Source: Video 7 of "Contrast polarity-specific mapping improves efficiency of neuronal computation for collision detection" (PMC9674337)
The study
The authors use calcium imaging, electrophysiology, behaviour and modelling in adult Schistocerca americana to ask how light-increase (ON) and light-decrease (OFF) visual inputs are distributed over the dendrites of one identified neuron, the lobula giant movement detector (LGMD).

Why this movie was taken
It is part of the tests of how visual space maps onto the dendrites. The LGMD in the exposed right optic lobe of a live animal was filled with the calcium indicator Oregon Green BAPTA-1 (greyscale, brighter when calcium rises) and filmed with a wide-field CCD camera. The square at upper left is not tissue: it is an inset showing the visual stimulus, a white moving dot, shown to the right eye. Dendritic field C is at top centre, in focus. This is raw fluorescence, not dF/F and before motion correction. Frames are at 5 Hz, real speed; image about 630 × 470 µm; the same series gives its scale bar as 100 µm. No clock is printed.

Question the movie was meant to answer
Does fluorescence in the LGMD dendrites change as a white dot moves across the visual field, and if so where and with what timing across the branches?

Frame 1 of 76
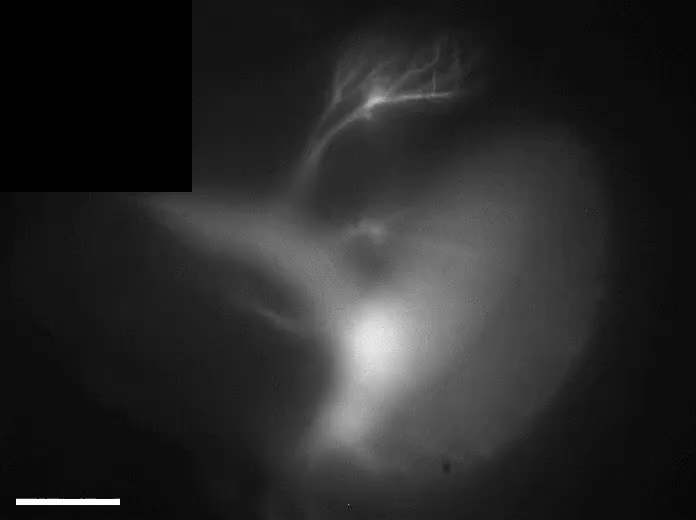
The LGMD is at rest here, before any stimulus: the inset is dark with no dot, so this frame provides the baseline for later calcium changes. This single identified neuron collects visual input in the optic lobe and, as known from earlier work, drives the descending DCMD neuron one-for-one, helping trigger escape from looming objects. Its large field A receives retinotopic cholinergic excitation for light decreases. Fields B and C were classically assigned feedforward GABAergic inhibition, which leaves open where excitation for light increases arrives.

Field C is in focus, its stalk dividing into a thick main branch and a spray of fine twigs. The broad, blurred fan on the opposite side of the cell is probably field A, lying outside the focal plane, and its branches converge on a thick trunk. The trunk's brightness probably reflects its large dye-filled volume rather than high calcium, since Oregon Green BAPTA-1 already fluoresces at resting calcium.

A white dot will deliver a local brightening at its leading edge and a darkening at its trailing edge. If retinotopic inputs drive field C, calcium should rise in different branches in sequence; if inputs converge without a map, the branches should brighten together. Inhibition alone need not raise calcium.

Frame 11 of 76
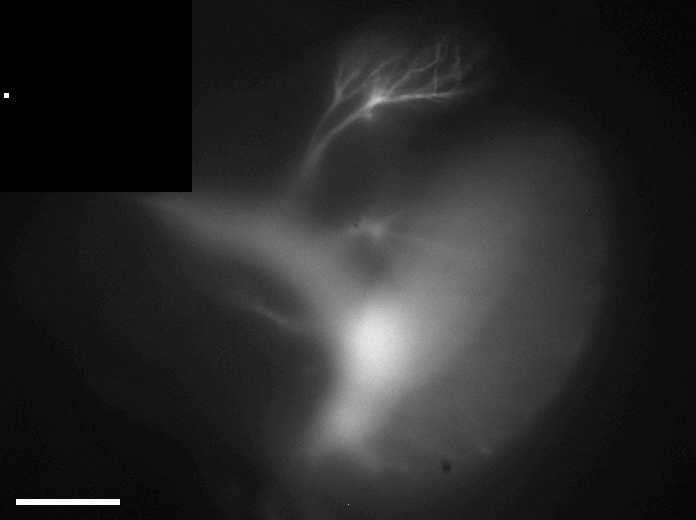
The LGMD stays at rest for almost two seconds, then the stimulus begins. By this frame a small white dot has entered at one edge of the visual field, halfway up, and field C's twigs are only about 2% brighter than at rest, the first hint of a response. The stalk, the trunk and blurred field A have not changed. Before the dot, the twigs held steady to within about half a percent once tissue sway is allowed for, even though the live brain swung sideways by about 1.5 µm, probably with breathing. Neither spontaneous calcium fluctuations nor movement is therefore large here, so a later rise can be tied to the dot with some confidence. The finer twigs look crisper than in the first frame, but that is image compression easing.

A response this small is expected so early. The dot appeared only about 0.2 s ago and covers few facets. Signals must pass from photoreceptors through the lamina and medulla, and calcium must then accumulate. In field A, earlier work found that calcium enters only through the nicotinic receptors of its afferents (PMC5997271); whether field C has a similar route is still open.

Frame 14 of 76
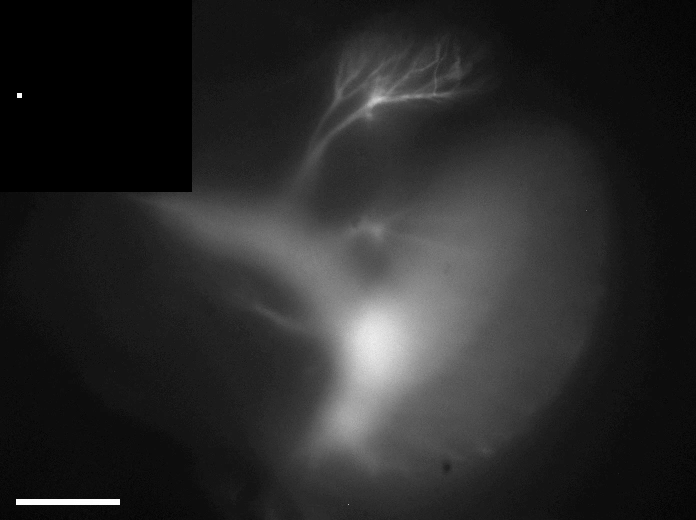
Field C is now responding: its twigs have brightened by about 15% as the dot moves a tenth of the way into the visual field. The rise was already clear a frame or two after the dot appeared and has grown in each frame since, which suits synaptic input arriving through the lamina and medulla. It is strongest in a small cluster near the far end of the arbor and in twigs just beyond the branch points, but lesser brightening lies between them. The whole region gains light, so this is calcium entry and not refocusing.

GABA-gated chloride channels alone would not cause it, so field C probably receives excitation, with calcium entering through calcium-permeable receptors or voltage-gated channels. The dot's bright leading edge and dark trailing edge cannot yet be separated. Several separated sites answer a dot that has barely moved, which favours spread-out input over a strict map.

The thick process that field C's stalk joins, probably leading toward the axon, also gains about 6%, more than the 4% in the stalk between them, so it seems to have its own calcium source. The trunk and field A are almost unchanged.

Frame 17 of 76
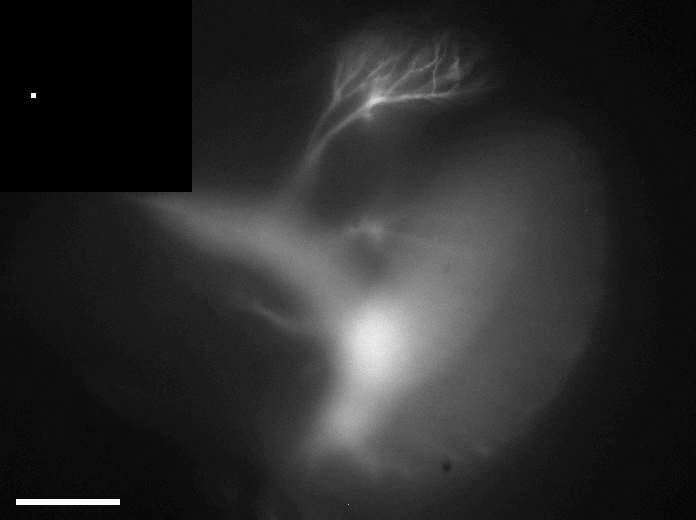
Field C's calcium climbs steeply: its twigs are now about 32% brighter than at rest, having doubled their gain in 0.6 s, while the dot moves to about a sixth of the way across the visual field. The brightening now covers the whole spray, from the twigs near the stalk to the far tips, with the far cluster still standing out. No patch of brightness travels from twig to twig; the arbor rises as one. Convergent or scattered input would do this, whereas a sharp map should leave most branches dark while the dot covers so little of the field.

The main branch and stalk gain less than the twigs, as expected if calcium enters the fine dendrites and is diluted in thicker ones, although the stalk is also less well focused. The thick process reaches about 14% above rest. Low-threshold calcium channels lie at the spike-initiation zone and along half of the neurite leading to it (PMC5947989), so this rise probably reflects depolarization or spiking there.

Field A is only beginning to answer, with a few percent of added light on its margin on the side away from field C.

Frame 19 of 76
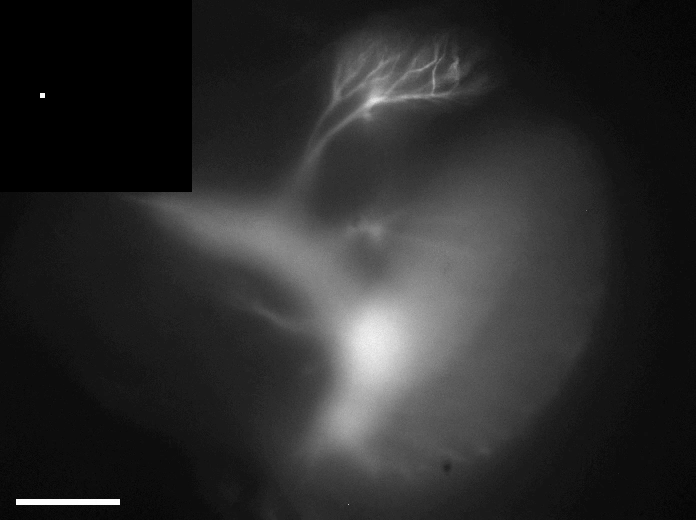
Field C takes up calcium faster than before: its twigs go from about 32% to 50% above rest in 0.4 s, including the largest single step so far, as the dot passes just over a fifth of the way across the visual field. Every part of the arbor rises together, and thin twigs of the far half stand out because they gain most relative to their resting brightness. The steepening may mean that the dot is recruiting more inputs, that inputs sum with slow clearance, or that depolarization is opening voltage-gated calcium channels.

The tissue shifts slightly sideways in these frames, but by no more than it did at rest, when the fluorescence barely changed, so movement cannot account for a gain of this size.

Field A now shows a local response as well. A patch on its blurred margin, on the side away from field C, has roughly doubled its gain to about 10%, while the rest of the fan has gained only a few percent, much of which could be scattered light. A confined patch is what field A's known map would give for a dot near one edge of the visual field, probably driven by the darkening at its trailing edge.

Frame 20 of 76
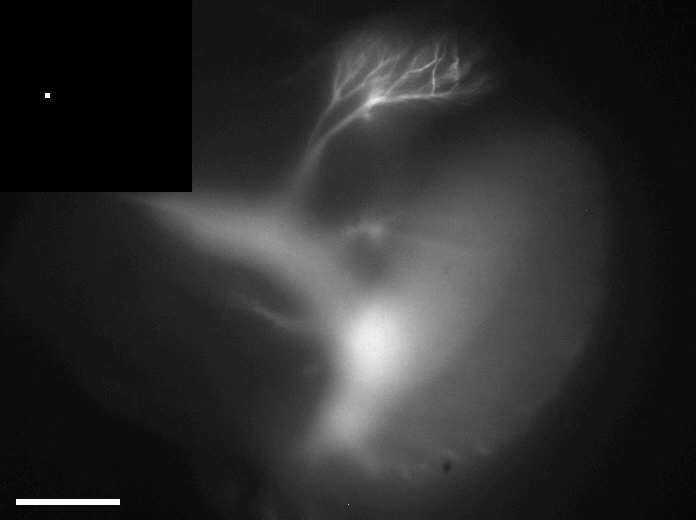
The LGMD's response builds sharply in this single 0.2 s step, as the dot reaches about a quarter of the way across the visual field. Field C's twigs rise from about 50% to 59% above rest. The thick process that its stalk joins makes its largest step so far, from about 22% to 29%, with smaller simultaneous jumps in the stalk and the thin neurite beside the trunk.

A step shared by the process and its connected branches suggests a strong depolarization or a burst of spikes, which would open the calcium channels near the spike-initiation zone. This is a guess, since no spikes were shown here. If it is right, calcium-activated potassium channels in the same region (PMC5947989) should soon restrain firing.

The size of the field C signal is notable for a small dot of constant size, since small translating objects make the LGMD fire less than looming ones. Calcium imaging of field A has likewise shown that a small translating square can activate a surprisingly wide stretch of dendrite (PMC5997271), so dendritic calcium and firing need not rank stimuli alike.

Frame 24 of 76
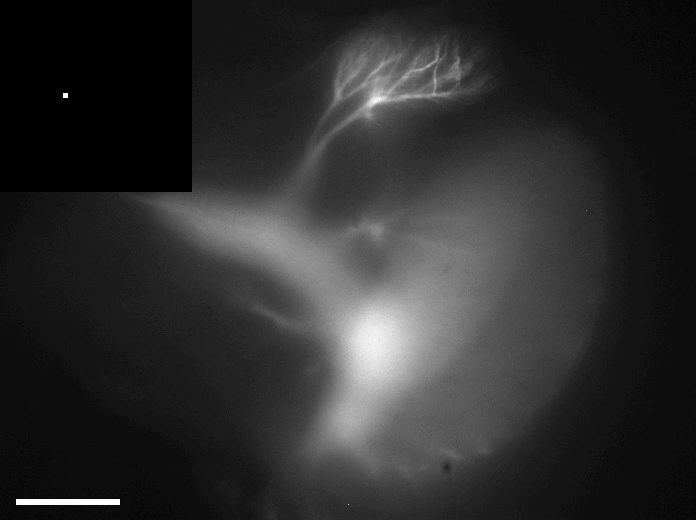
Field C reaches its calcium peak and levels off. Its twigs climb to about 69% above rest within the first 0.4 to 0.6 s of this interval and then stay there, as the dot nears a third of the way across the visual field. Sites across the arbor peak within about 0.4 s of one another, with no sweep from one group of twigs to the next while the dot has crossed many new facets. This near-synchrony argues against a strict map along field C, although scattered light blends neighbouring twigs and could hide fine differences.

The plateau means that calcium entry has fallen until removal matches it. The dye is not obviously limiting, since much of the arbor is still far from the brightest part of the image, but a high-affinity indicator may compress the peak.

The thick process also levels off, at about a third above rest. Field A behaves differently: its marginal patch keeps growing, from about 14% to 23%, and extends along the margin away from where it began. Such an ordered shift is what a retinotopic input would produce as the dot advances.

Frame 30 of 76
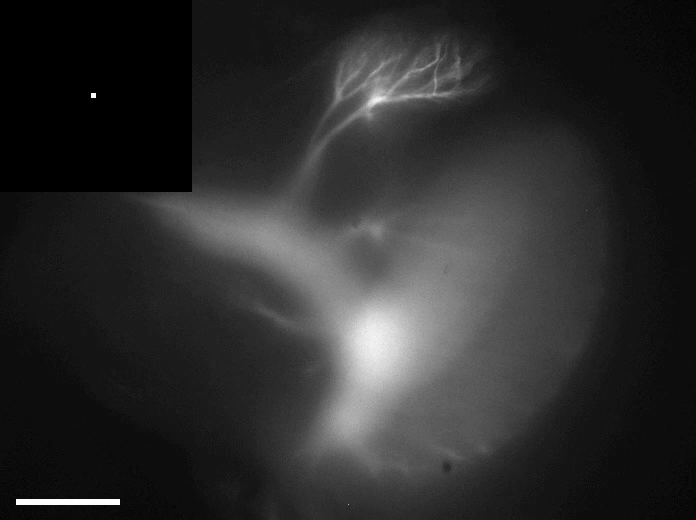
Field C begins to lose calcium while the dot is still moving. Its twigs fall from about 69% to 56% above rest over 1.2 s as the dot travels from a third to almost halfway across the visual field. The arbor dims together, most visibly in the far twigs, and the thick branch point fades least, as expected where calcium is cleared faster from thin processes with much membrane for their volume.

A decline under continued stimulation means that drive to field C has weakened. Possible reasons are habituation of its inputs, inhibition before or on the LGMD, or inputs that favour the part of the visual field the dot entered through. The frames do not choose among them.

The thick process falls too, from about 33% to 28%, so any burst there has passed its peak. This fits calcium-activated potassium channels limiting firing, but reduced synaptic drive would look the same.

In field A the marginal patch holds up longer: its leading part, farthest along the margin, still brightens slightly early in this interval, as the rest of the cell fades. That lag again suggests ordered input to field A.

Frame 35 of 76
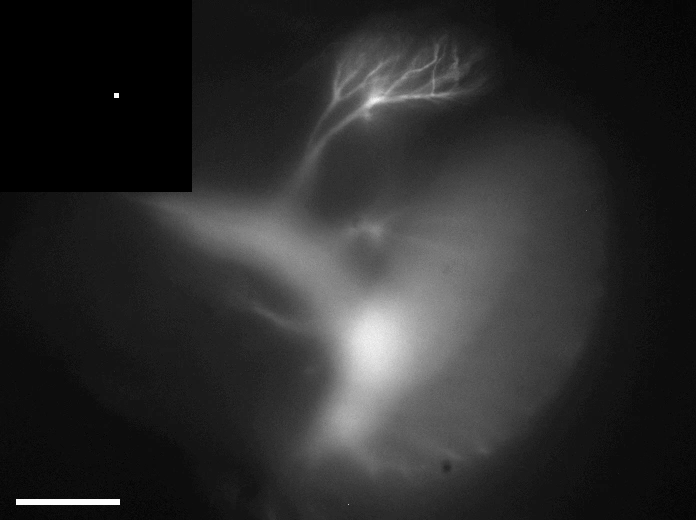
The LGMD's calcium keeps falling although the dot is still crossing the middle of the visual field, now about three-fifths of the way across. Field C's twigs drop from about 56% to 48% above rest, and the thick process from about 28% to 24%, with no second rise in either. New facets are being stimulated all the time, so a uniform, tireless input to field C is ruled out: the drive either adapts, is held down by inhibition, or comes mainly from the region already passed.

No group of twigs brightens as others dim. The slight sideways shift of the branch point is the regular sway of the tissue and does not redistribute the signal.

Field A's marginal patch fades from about 20% to 17% and no longer moves along the margin, even though the dot does. Its known map predicts that neighbouring branches should now respond. The light decrease behind a small white dot may be too weak or too adapted to show there, and blur would hide a modest rise.

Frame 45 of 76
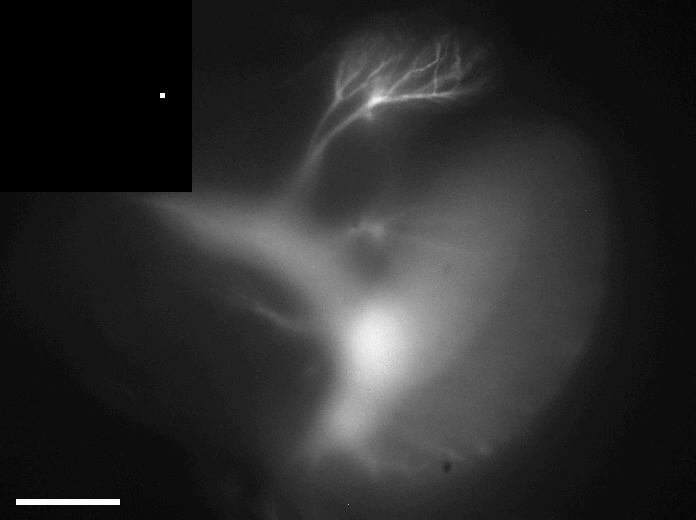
Field C continues its slow calcium decline over these two seconds, from about 48% to 40% above rest, as the dot travels from about three-fifths to about 85% of the way across the visual field. The fall is slower than just after the peak. A weak continuing input could be slowing it, as could the high-affinity dye, which releases calcium gradually, and the two look alike here.

No twigs brighten in step with the dot's later positions, so the second half of the visual field does not get its own branch of field C, at least not strongly. Lateral inhibition among the inputs and habituation are known to restrain the LGMD's responses to small moving objects and may explain the weak late drive.

The thick process drifts down to about 21% and the trunk changes by only a percent or so, with no new burst. Field A's marginal patch remains near 16%. The small gain in brightness around the trunk comes with the tissue's regular sway, and so is probably movement.

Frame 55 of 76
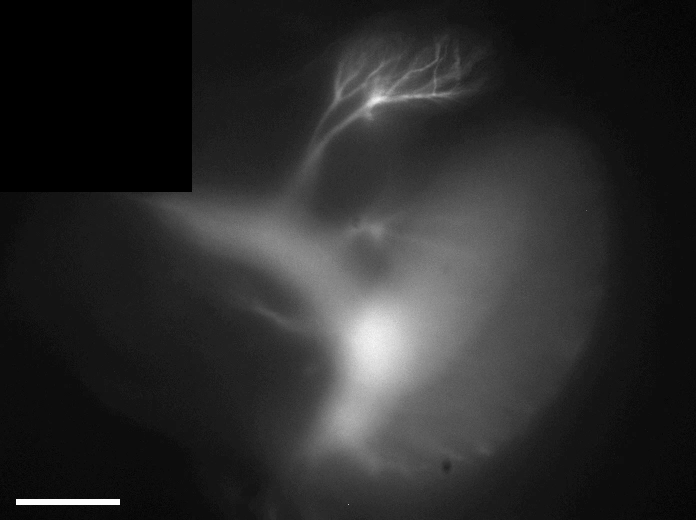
The LGMD has just lost its stimulus: the dot slides to the edge of the visual field and is gone by this frame. Its disappearance is a final small light decrease for the last facets it crossed, yet neither field C nor field A gives an OFF response that stands out. Field C's twigs simply keep fading, from about 40% to 30% above rest, and pass below half of their peak value about five seconds after it.

The decline is not visibly interrupted as the dot leaves, which suggests that the dot was adding little calcium during its last stretch. Pumps and exchangers are removing what entered during its first third, slowed by buffering on Oregon Green BAPTA-1.

The thick process falls to about 17% and field A's marginal patch to about 12%. Photobleaching could contribute to a dimming like this, but the trunk, which receives the same light, stays a few percent above its own resting level, so most of field C's fall is calcium clearance.

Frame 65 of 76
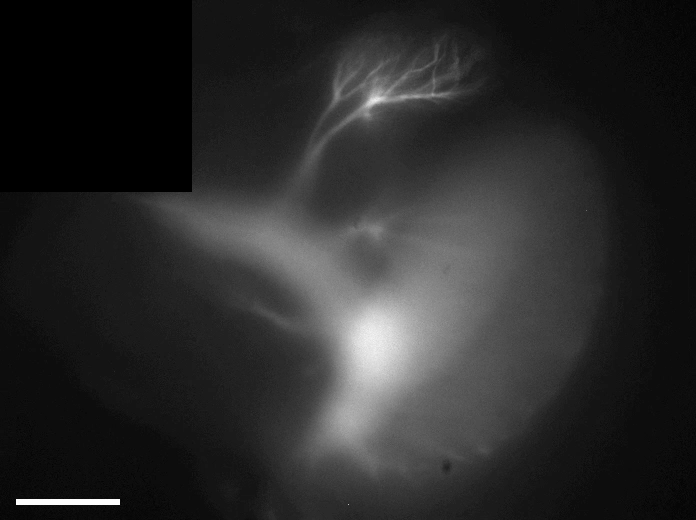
Field C is clearing calcium with no stimulus present: about two seconds after the dot left, its twigs have faded from about 30% to 24% above rest. The loss is spread over the whole spray, and field C keeps its pattern of stalk, branch point and twigs, so the arbor is dimming and not merely going out of focus. The sway that displaces the stalk slightly is no larger than it was at rest.

The thin twigs lose their gain faster than the branch point and stalk, which fits their large membrane area for pumps and exchangers relative to volume. Clearance is still slow for fine dendrites, probably because the dye holds calcium tightly and lengthens its decay.

The thick process eases to about 15% and field A's marginal patch to about 11%. Neither shows a delayed burst or rebound, and no branch brightens late, so the dot's departure did not release the neuron from inhibition strongly enough to raise calcium.

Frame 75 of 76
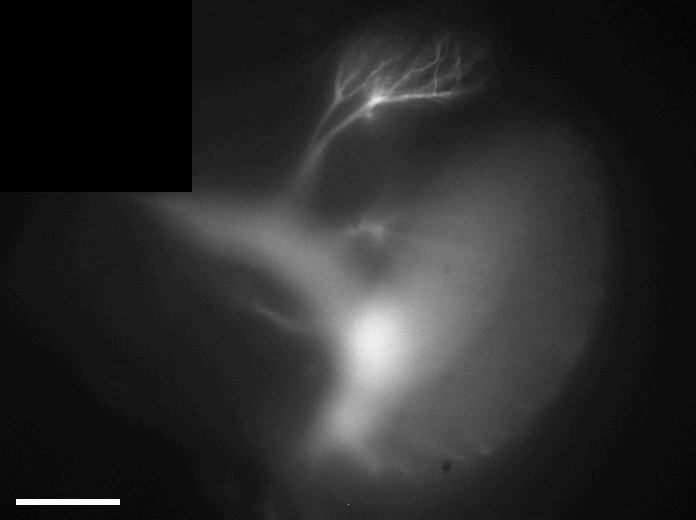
The LGMD is still returning toward rest about four seconds after losing the dot, and has not arrived. Field C's twigs ease from about 24% to 20% above their level before the stimulus, more slowly than before, and the thick process stays about 13% above its own. These frames are therefore not a second baseline. The remaining signal is probably residual calcium held by the cell's buffers and the dye; a small change in focus since the start could add to it.

The regular sideways sway continues and slightly changes the clarity of the branch point and of the thin neurite beside the trunk, without interrupting the decline. No late rise appears in field C, the trunk or field A, so the neuron fires no delayed burst large enough to see. The trunk is still a few percent above its starting level, so bleaching has not been marked.

Calcium removal over several seconds means that closely spaced stimuli would meet field C before it had fully recovered.

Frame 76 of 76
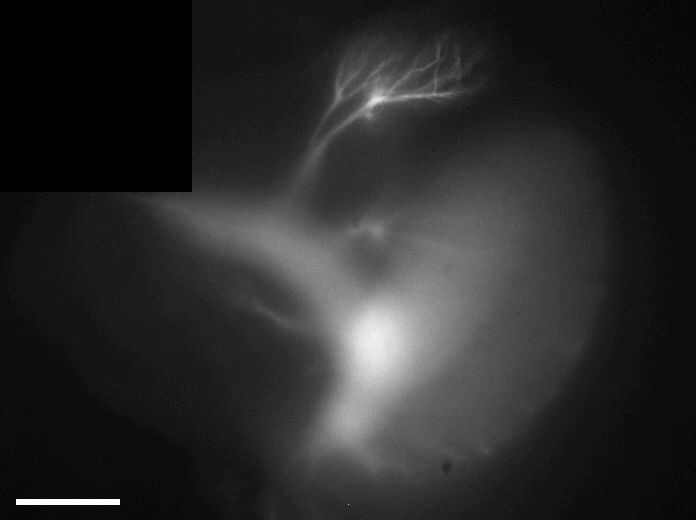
The LGMD does not visibly change over this last 0.2 s, and ends the movie with field C's twigs still about 20% above their level before the stimulus. The thick process also remains raised, by about 13%. Recovery is therefore incomplete, and slow enough that a single frame step cannot show it. The slight differences in the thin neurite and the small process near the trunk are no larger than the usual flicker between neighbouring frames.

This flicker, together with the sway, shows how much apparent change arises without visual input. It is about a percent, far below the gain of more than two-thirds that field C's twigs made while the dot crossed the first third of its path. That gain was a calcium response, and purely inhibitory chloride input cannot easily explain it, so field C very probably receives excitation from this stimulus. Whether the light increase or the following light decrease supplies it cannot be read from one sweep of a white dot.

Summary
The LGMD gathers visual signals over its dendrites and, in earlier work, drives escape through the DCMD. Light-decrease inputs are known to map onto field A; this movie tests field C with a white dot, whose leading edge brightens and trailing edge darkens. Oregon Green BAPTA-1 reports calcium entry but already fluoresces at rest.

The neuron rested until the dot appeared at frame 10 (1.8 s). Field C's twigs began to brighten at frames 11–12, within 0.4 s, and rose across the whole arbor to about 69% above rest at frames 22–24 (4.2–4.6 s), when the dot was only a third of the way across. They then declined while the dot kept moving, to 48% at frame 35, 30% at frame 55 just after it left, and 20% at the end. The thick process that field C's stalk joins rose by about a third, and a patch on field A's margin by about a quarter; the trunk changed by about 6%. The tissue swayed by about 2 µm every 3 s throughout, including at rest, when fluorescence held steady, so movement does not explain the rise.

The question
Yes: fluorescence in field C changes strongly as the dot moves. The rise starts within 0.4 s of the dot's appearance, is half complete about 1.5 s after it, and peaks at about 2.5 s. Sites across the arbor reach half their rise within about 0.4 s of one another (standard deviation about 0.07 s) and in no consistent order along it, whereas the dot takes more than 8 s to cross. Field C therefore responds almost as a unit, which argues against a strict map and for convergent or scattered input. Scattered light in wide-field imaging blends neighbouring twigs, so a fine or partial map is not excluded.

Field A responds more weakly and locally. Its marginal patch, out of focus, reaches half its rise about 0.5 s later at one end than at the other, some 90 µm away, in the same direction as the crescent that sweeps along field A in this series' black-dot recording. It stops spreading when the dot is about two-fifths across.

The movie cannot separate light-increase from light-decrease input: field C also brightens in the series' black-dot recording.

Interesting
1. Field C falls while the dot is still crossing new facets. Habituation, inhibition before or on the LGMD, or inputs favouring the dot's entry side could cause this. The other white-dot recording of the series also peaks about a third of the way across, so the decline is probably not an accident of one sweep. Confidence that it is real is high; the cause is open. Reversing the dot, or starting it mid-field, would separate adaptation from position.

2. The thick process, probably near the spike-initiation zone, gains calcium beyond that of the stalk feeding it, with its largest step at frame 20. Low-threshold calcium channels and calcium-activated potassium channels occur there (PMC5947989), so a spike burst is likely. Confidence is moderate. Recording DCMD spikes during imaging would test it.

3. A few sites, including a cluster near the arbor's far end, stand out first, at frames 12–14, before the whole arbor follows. They may receive the densest input from the dot's entry side, or simply be thinner and better focused. Confidence is low to moderate. Repeated sweeps in both directions, with local flashes at single positions, would show whether the same twigs lead and to which polarity.

